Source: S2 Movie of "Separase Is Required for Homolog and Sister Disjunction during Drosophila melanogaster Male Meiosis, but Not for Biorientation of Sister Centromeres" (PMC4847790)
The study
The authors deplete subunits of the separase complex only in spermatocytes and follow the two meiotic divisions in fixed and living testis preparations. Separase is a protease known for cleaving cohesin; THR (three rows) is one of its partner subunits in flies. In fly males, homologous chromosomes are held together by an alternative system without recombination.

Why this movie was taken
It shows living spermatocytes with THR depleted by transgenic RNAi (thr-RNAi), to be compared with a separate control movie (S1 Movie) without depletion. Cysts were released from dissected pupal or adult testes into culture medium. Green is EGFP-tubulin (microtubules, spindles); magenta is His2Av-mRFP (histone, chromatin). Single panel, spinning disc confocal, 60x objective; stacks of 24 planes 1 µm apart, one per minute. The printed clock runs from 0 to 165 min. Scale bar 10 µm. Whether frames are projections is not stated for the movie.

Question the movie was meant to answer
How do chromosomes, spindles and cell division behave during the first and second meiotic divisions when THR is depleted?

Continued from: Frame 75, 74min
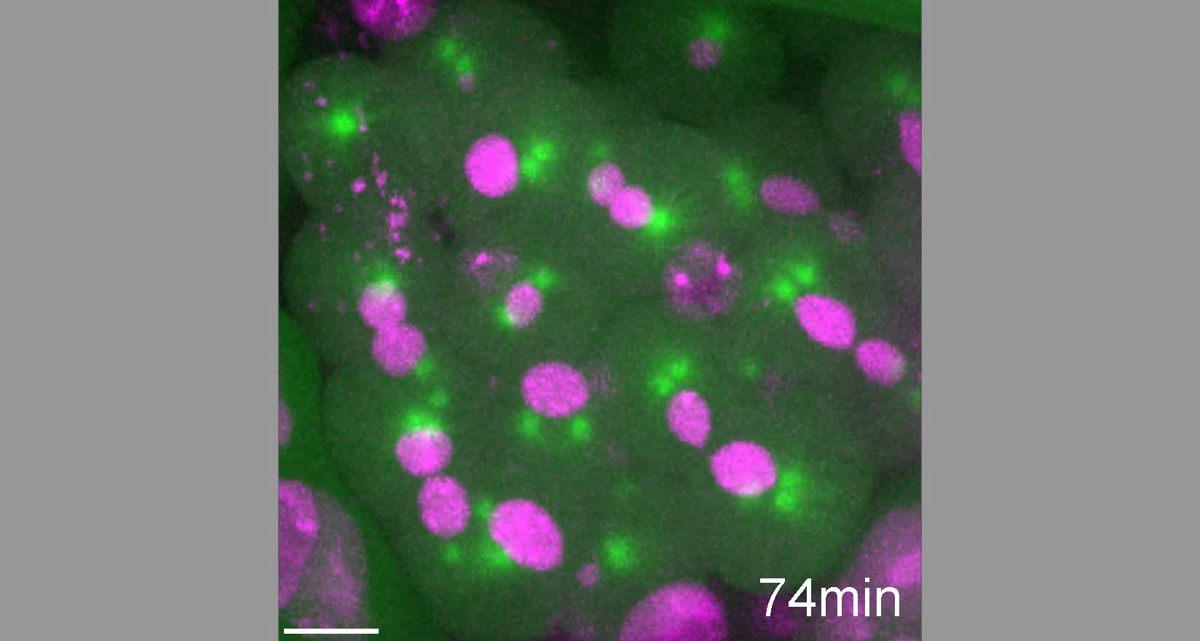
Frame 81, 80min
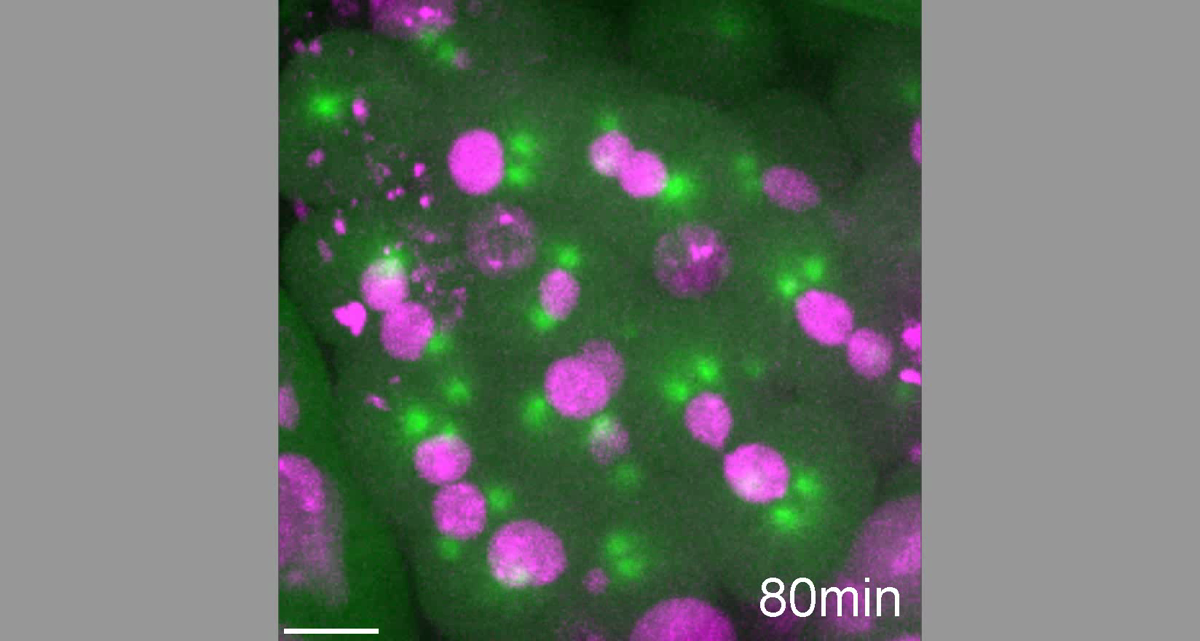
The spermatocytes remain in interkinesis, with centrosomes now clearly migrating apart toward the positions where the meiosis II spindle poles will form. Beside the central cell's large nucleus, the two foci move apart gradually from about 5 to 7 µm, faster after 77 min, although the right-hand one ends against a deeper nucleus. The foci flanking its small sister also part further, and those of the upper-left cell become a distinct pair. In the lowest cell's chromatin-poor daughter, the single aster lengthens at 76 min and resolves into two foci by 78 to 80 min, about 2 µm apart. Its centriole pair is probably separating, later than in its neighbours, so this step needs neither a normal nucleus nor a normal chromosome share; cytoplasm shared within the cyst could help trigger it. Centrosome separation is normally driven by microtubule motors.

The lowest cell's large nucleus changes from oval to nearly round, consistent with chromatin relaxing within its envelope. The joined pairs persist, so lingering chromatin links remain possible.

The spermatocyte nuclei keep smooth, bounded His2Av with no loss of diffuse signal and no spindle, so meiosis II has not visibly begun.

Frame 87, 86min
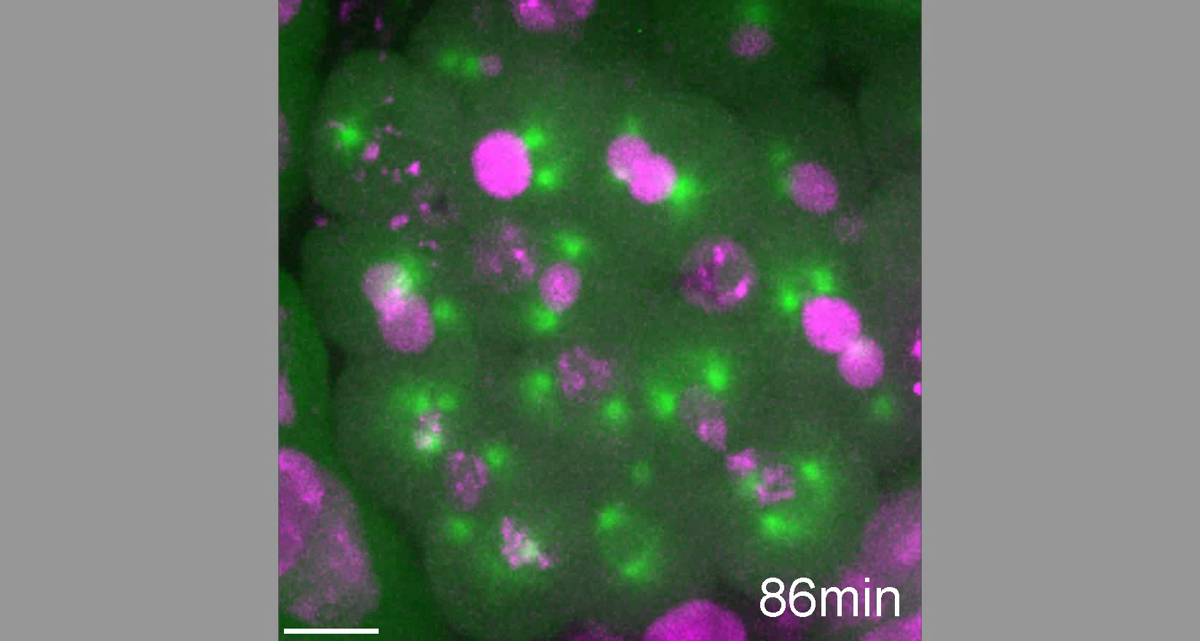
The leading cells now enter meiosis II. Their smooth nuclei lose diffuse His2Av and leave small, separate chromatin masses, first in the lowest cell (82 to 83 min), then in the lower-right pair, the lower-left pair and the nucleus beside the central cell's asters by 85 to 86 min. As at meiosis I entry, soluble histone probably escapes as the envelope becomes permeable, while the chromatin condenses. The upper and far-right pairs, late before, remain smooth, as does the central cell's small nucleus, so entry keeps roughly the earlier order.

In the lower-right pair, condensed masses sit at the two facing tips, consistent with a chromatin link persisting between daughters.

In the lowest cell's nearly chromatin-free daughter, the two foci part from about 2 to 6 µm and microtubules outline an oval between them. This is probably an early spindle assembling from centrosomes, as in other fly spermatocytes lacking chromosomes. Sister separation remains untested.

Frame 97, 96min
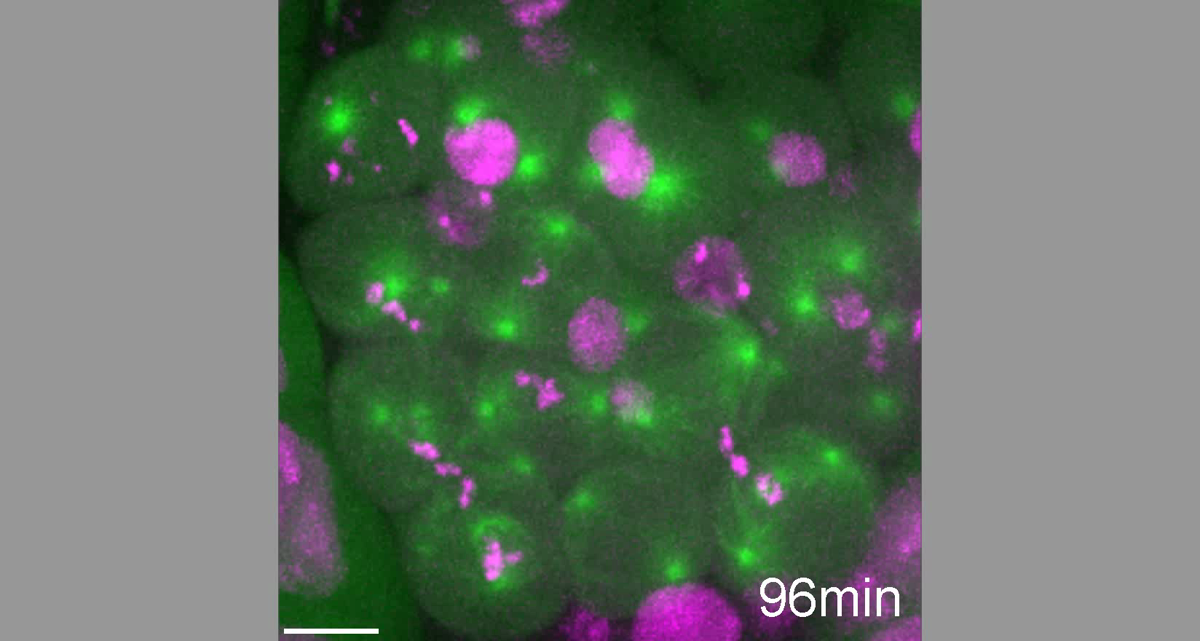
Most leading cells are now in prometaphase II, and their condensing chromatin points to links that persist between daughters. In the lower-left pair, two separate clusters resolve by 93 to 96 min into a chain of compact masses running from one daughter toward the other. The left-hand pair loses its diffuse His2Av by 88 to 89 min and forms a similar chain. In the lower-right pair, the masses line up across the daughters' boundary, and the lower cluster sits off its spindle axis toward its sister. Uncleaved connections probably tether the chromatin to that boundary, away from each daughter's equator.

The central cell's small nucleus condenses by about 91 min and the far-right pair by 93 min, whereas two upper nuclear groups remain smooth. The smooth nucleus appearing beside the central cell's chromatin probably comes from a deeper cell.

The nearly chromatin-free daughter's poles part from about 6 to 12 µm, so pole separation continues without visible chromatin. No cell shows anaphase II, leaving sister separation untested.

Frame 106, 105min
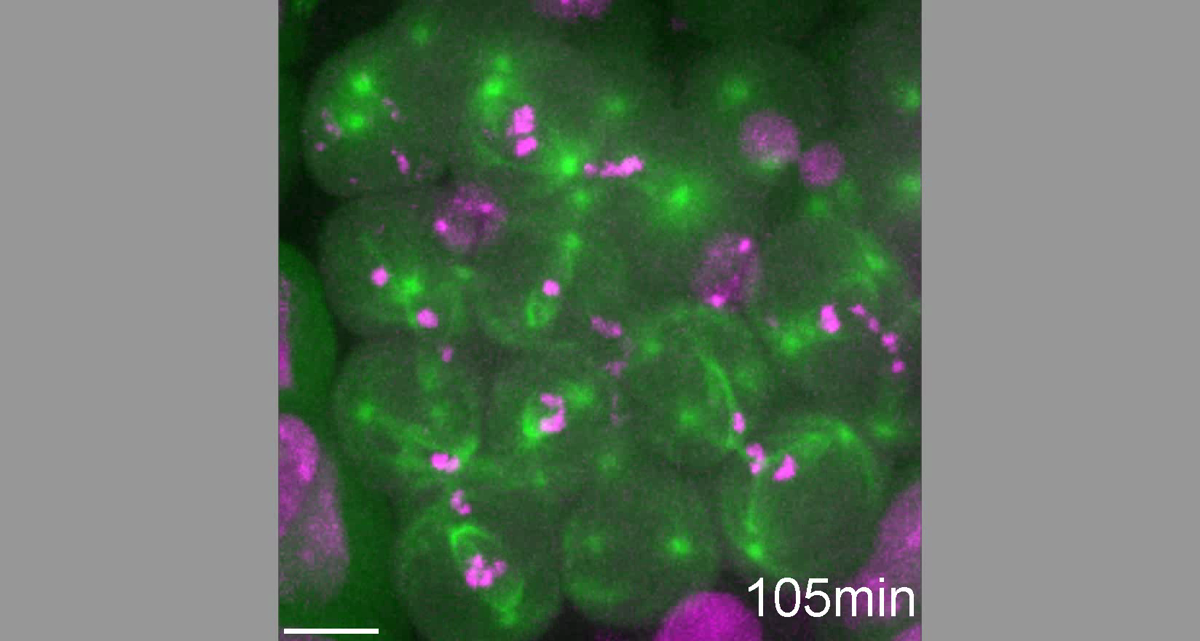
The later cells now join meiosis II, and the leaders build spindles around chromatin still tied toward its sister daughter. The upper-left cell's large nucleus and the touching upper pair lose their diffuse His2Av between 98 and 102 min. The pair becomes a single chain of masses, so the link through interkinesis was probably chromatin, not mere contact. The deeper cell's two nuclei condense by about 98 min and form a faint chain by 104, supporting the idea that they are spermatocyte daughters with the same defect. A smooth pair at the upper right still lags.

In the lower-right pair, long microtubule bundles run along each daughter's edge to masses at the shared boundary. They probably capture kinetochores, but persistent tethers keep the chromatin from centring. By contrast, the central cell's smaller daughter gathers its chromatin into one round mass between its poles.

The nearly chromatin-free daughter keeps two poles and some peripheral microtubules. No chromatin moves in anaphase II fashion, so sister separation remains untested.

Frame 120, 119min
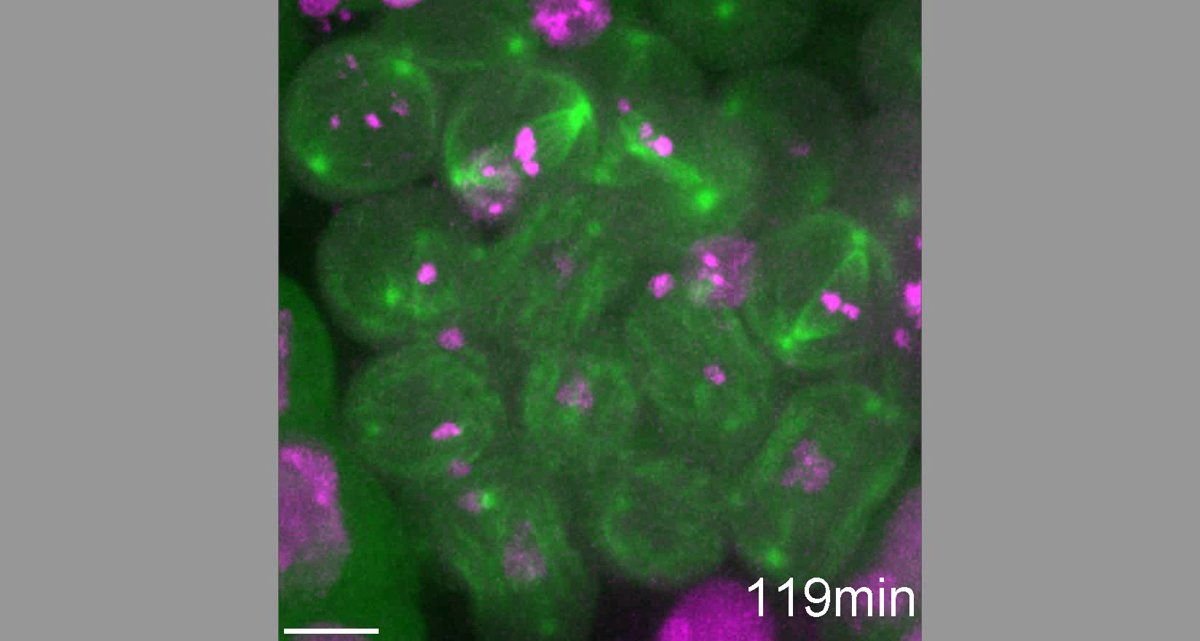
The leading spermatocytes now exit meiosis II without separating their chromatin into two sets. In the lowest cell, the central cell's daughters and the lower-right daughter, compact His2Av masses loosen and dim from about 112 to 114 min yet stay as single clusters near mid-cell. Meanwhile polar asters weaken and long microtubule bundles spread through the cytoplasm, and the lowest and lower-right cells elongate by 119 min. Exit comes roughly 30 min after envelope permeabilisation, as in meiosis I, so the timer runs while sister links probably persist, consistent with blocked separase activity.

Some links between daughters do give way: between 108 and 111 min the lower-right pair's chain parts at the daughters' boundary, one mass drawing into the upper daughter while the other two join in the lower one, which moves inward before decondensing. Spindle pulling may have broken the tether.

The nearly chromatin-free daughter loses its sharp asters and forms curved peripheral bundles, so this reorganisation needs little or no chromatin.

The later upper-left, upper and far-right cells build bipolar spindles by 112 to 119 min, their chromatin still compact between the poles and probably in metaphase II. The upper-left cell's sister daughter, with no clear nucleus, shows two poles at its edges but no focused spindle between them. No furrow is clear yet.

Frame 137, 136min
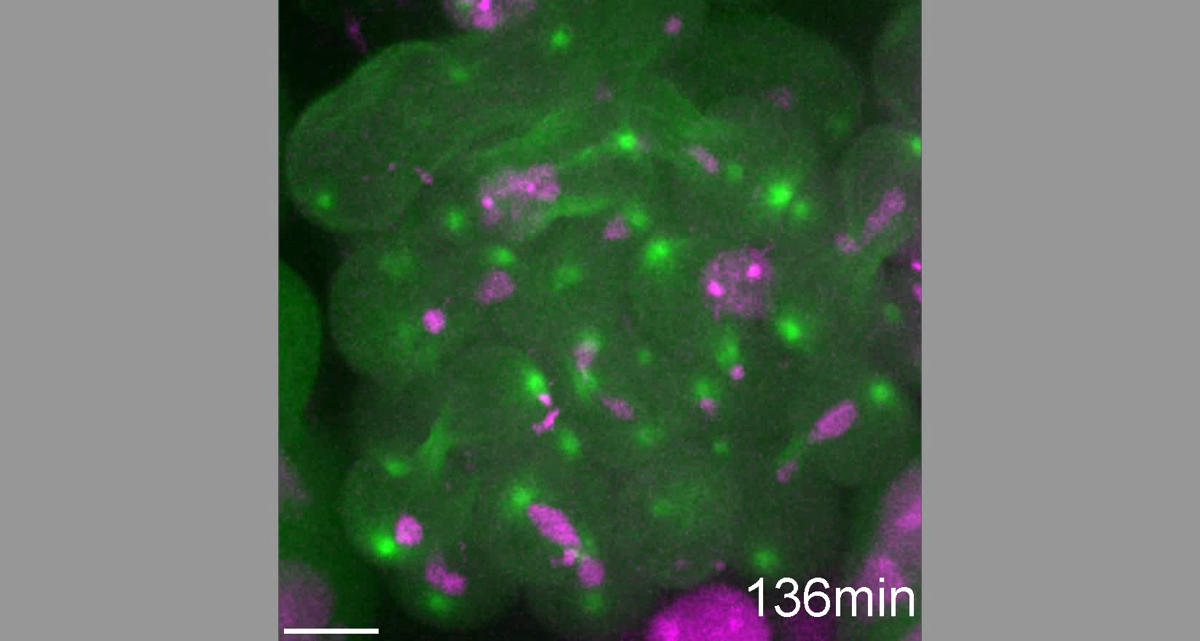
The leading cells now reach late meiosis II, and chromatin that stayed as single clusters is drawn out and constricted instead of parting into two sets. In the central cell's larger-share daughter, the loosened mass stretches from about 122 min, is two-lobed by 128, and forms two uneven pieces on either side of a tubulin-rich waist by 133 to 136. The lowest and lower-right daughters form long bands that narrow into a large mass with a small trailing piece. This repeats the meiosis I failure, so sister links probably persist while cytokinesis cuts or squeezes the chromatin, although late, partial sister separation cannot be excluded.

Cytoplasmic bundles give way to bright polar foci and short central-spindle bundles, so exit continues. The far-right daughter follows, dimming by 125 and stretching by 128 to 130, as does the upper pair's right-hand daughter. Both daughters of the upper-left cell elongate by 133 to 136, including the one with no clear nucleus, so anaphase-like elongation there proceeds with little visible chromatin. The lowest cell's chromatin-poor daughter instead loses its peripheral bundles and keeps only a tubulin haze, with no clear furrow.

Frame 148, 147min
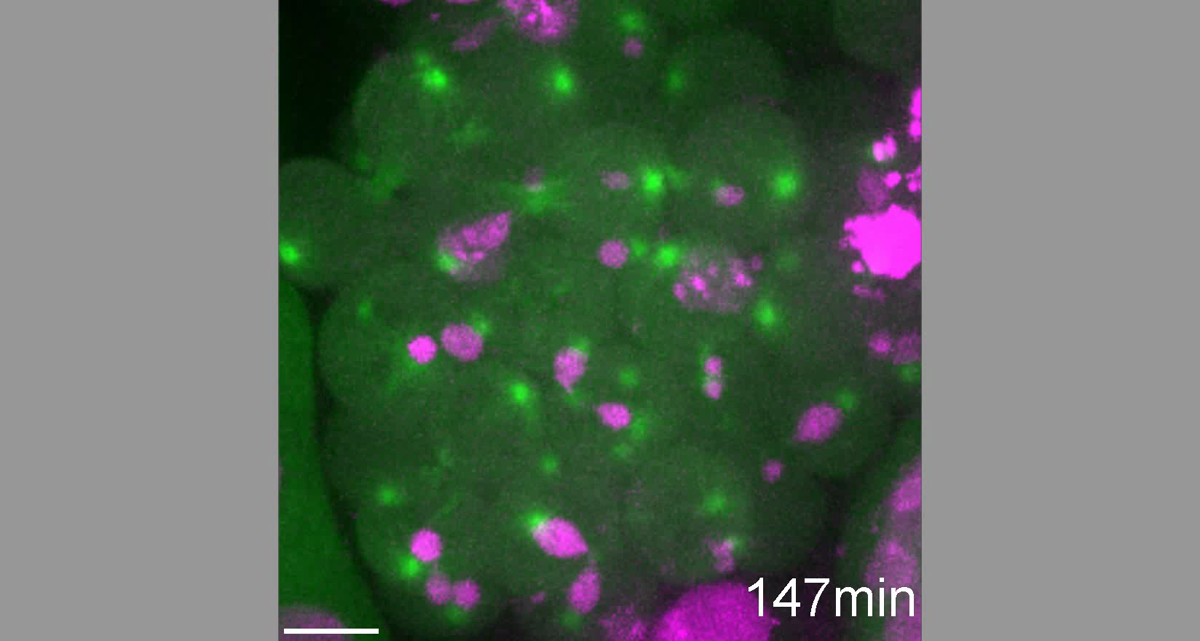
The leading cells now complete meiosis II, packaging unequal chromatin shares into nuclei. In the lowest cell, the drawn-out band resolves by about 140 min into a large teardrop and a smaller oval that end tapered toward each other. The central cell's larger-share daughter yields two tailed nuclei pointing at each other, and the lower-right daughter one large oval and one tiny body. Chromatin is probably relaxing inside re-forming envelopes, as after meiosis I. Normal sister separation should give nuclei of matching size, so this supports persistent sister linkage with cytokinetic partitioning, although His2Av cannot show which chromosomes each received.

The later upper cells follow. Their long bundles thin from about 140 min, and by 147 the chromatin-poor daughter of the upper-left cell appears as two rounded lobes with polar foci and a waist-shaped tubulin remnant at their junction. It has probably cleaved although neither lobe shows a clear nucleus, so a furrow can form here with little or no chromatin. Other midzone bundles also largely fade, while many nuclei keep an adjacent tubulin focus.

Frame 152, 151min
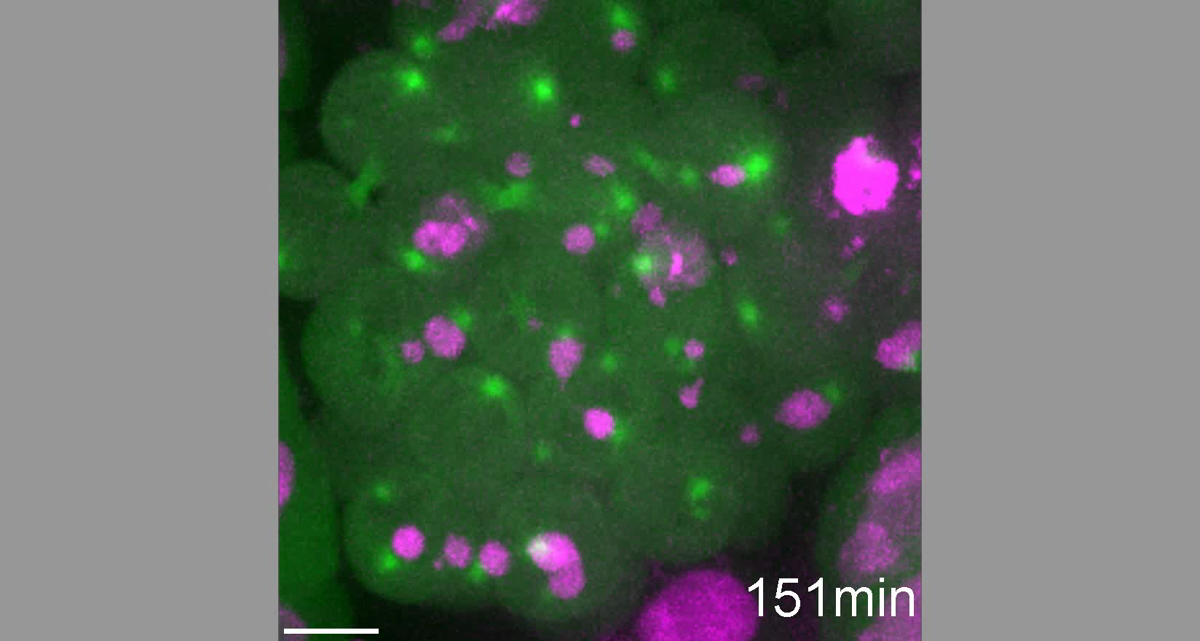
The spermatocytes finish meiosis II and settle into a spermatid-like state with nuclei of very unequal size. In a late upper cell, the distance between a small nucleus and its bright tubulin focus roughly halves over these 4 min, until they touch. In normal fly spermatids the centriole docks on the nuclear envelope as a basal body, so this may begin similar attachment despite the abnormal chromatin share.

The two nuclei from the central cell's larger-share daughter still point tails at each other, and at 148 to 149 min a very fine His2Av thread nearly joins them. A chromatin fibre probably still runs through or into their boundary, another sign that sisters were not cleanly released. The lowest cell's two unequal nuclei close their gap and abut or overlap. The cyst is also shifting, so this could be overlap in depth rather than re-joining.

In the upper-left cell's chromatin-poor daughter, the waist-shaped tubulin remnant persists between rounded lobes, supporting cleavage there, and a neighbouring midzone bundle also remains. No new spindle appears, as expected after the second division.

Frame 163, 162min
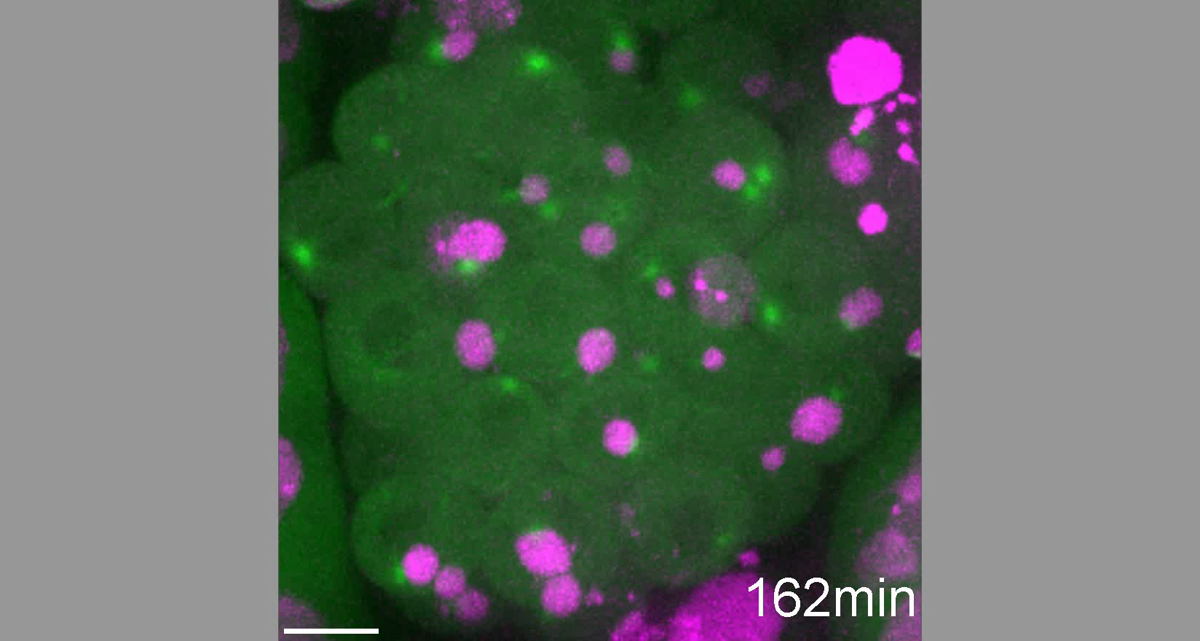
The spermatocytes have finished both divisions and are settling into an early spermatid-like state, their unequal chromatin shares now packaged in round, smooth nuclei. Nuclei that were teardrop-shaped lose their tails and shorten to ovals. Near the cyst's centre, a tailed chromatin fragment and a small neighbouring body, which had already overlapped and come apart once, appear as one small nucleus from 157 min on. Chromatin is probably relaxing inside new envelopes, and neighbouring pieces may share one, although overlap in depth is at least as likely.

The midzone microtubules disassemble too: the upper-left cell's waist-shaped remnant thins to a faint thread, and many tubulin foci dim as microtubule nucleation probably falls. Several cells contain round tubulin-poor areas, perhaps aggregating mitochondria, as in normal early spermatids, or nuclei with little chromatin.

The late upper cell's focus becomes a doublet lying just beside its nucleus, so docking remains unproven. No condensation or spindle returns: the division programme ends on time, without equal chromosome shares.

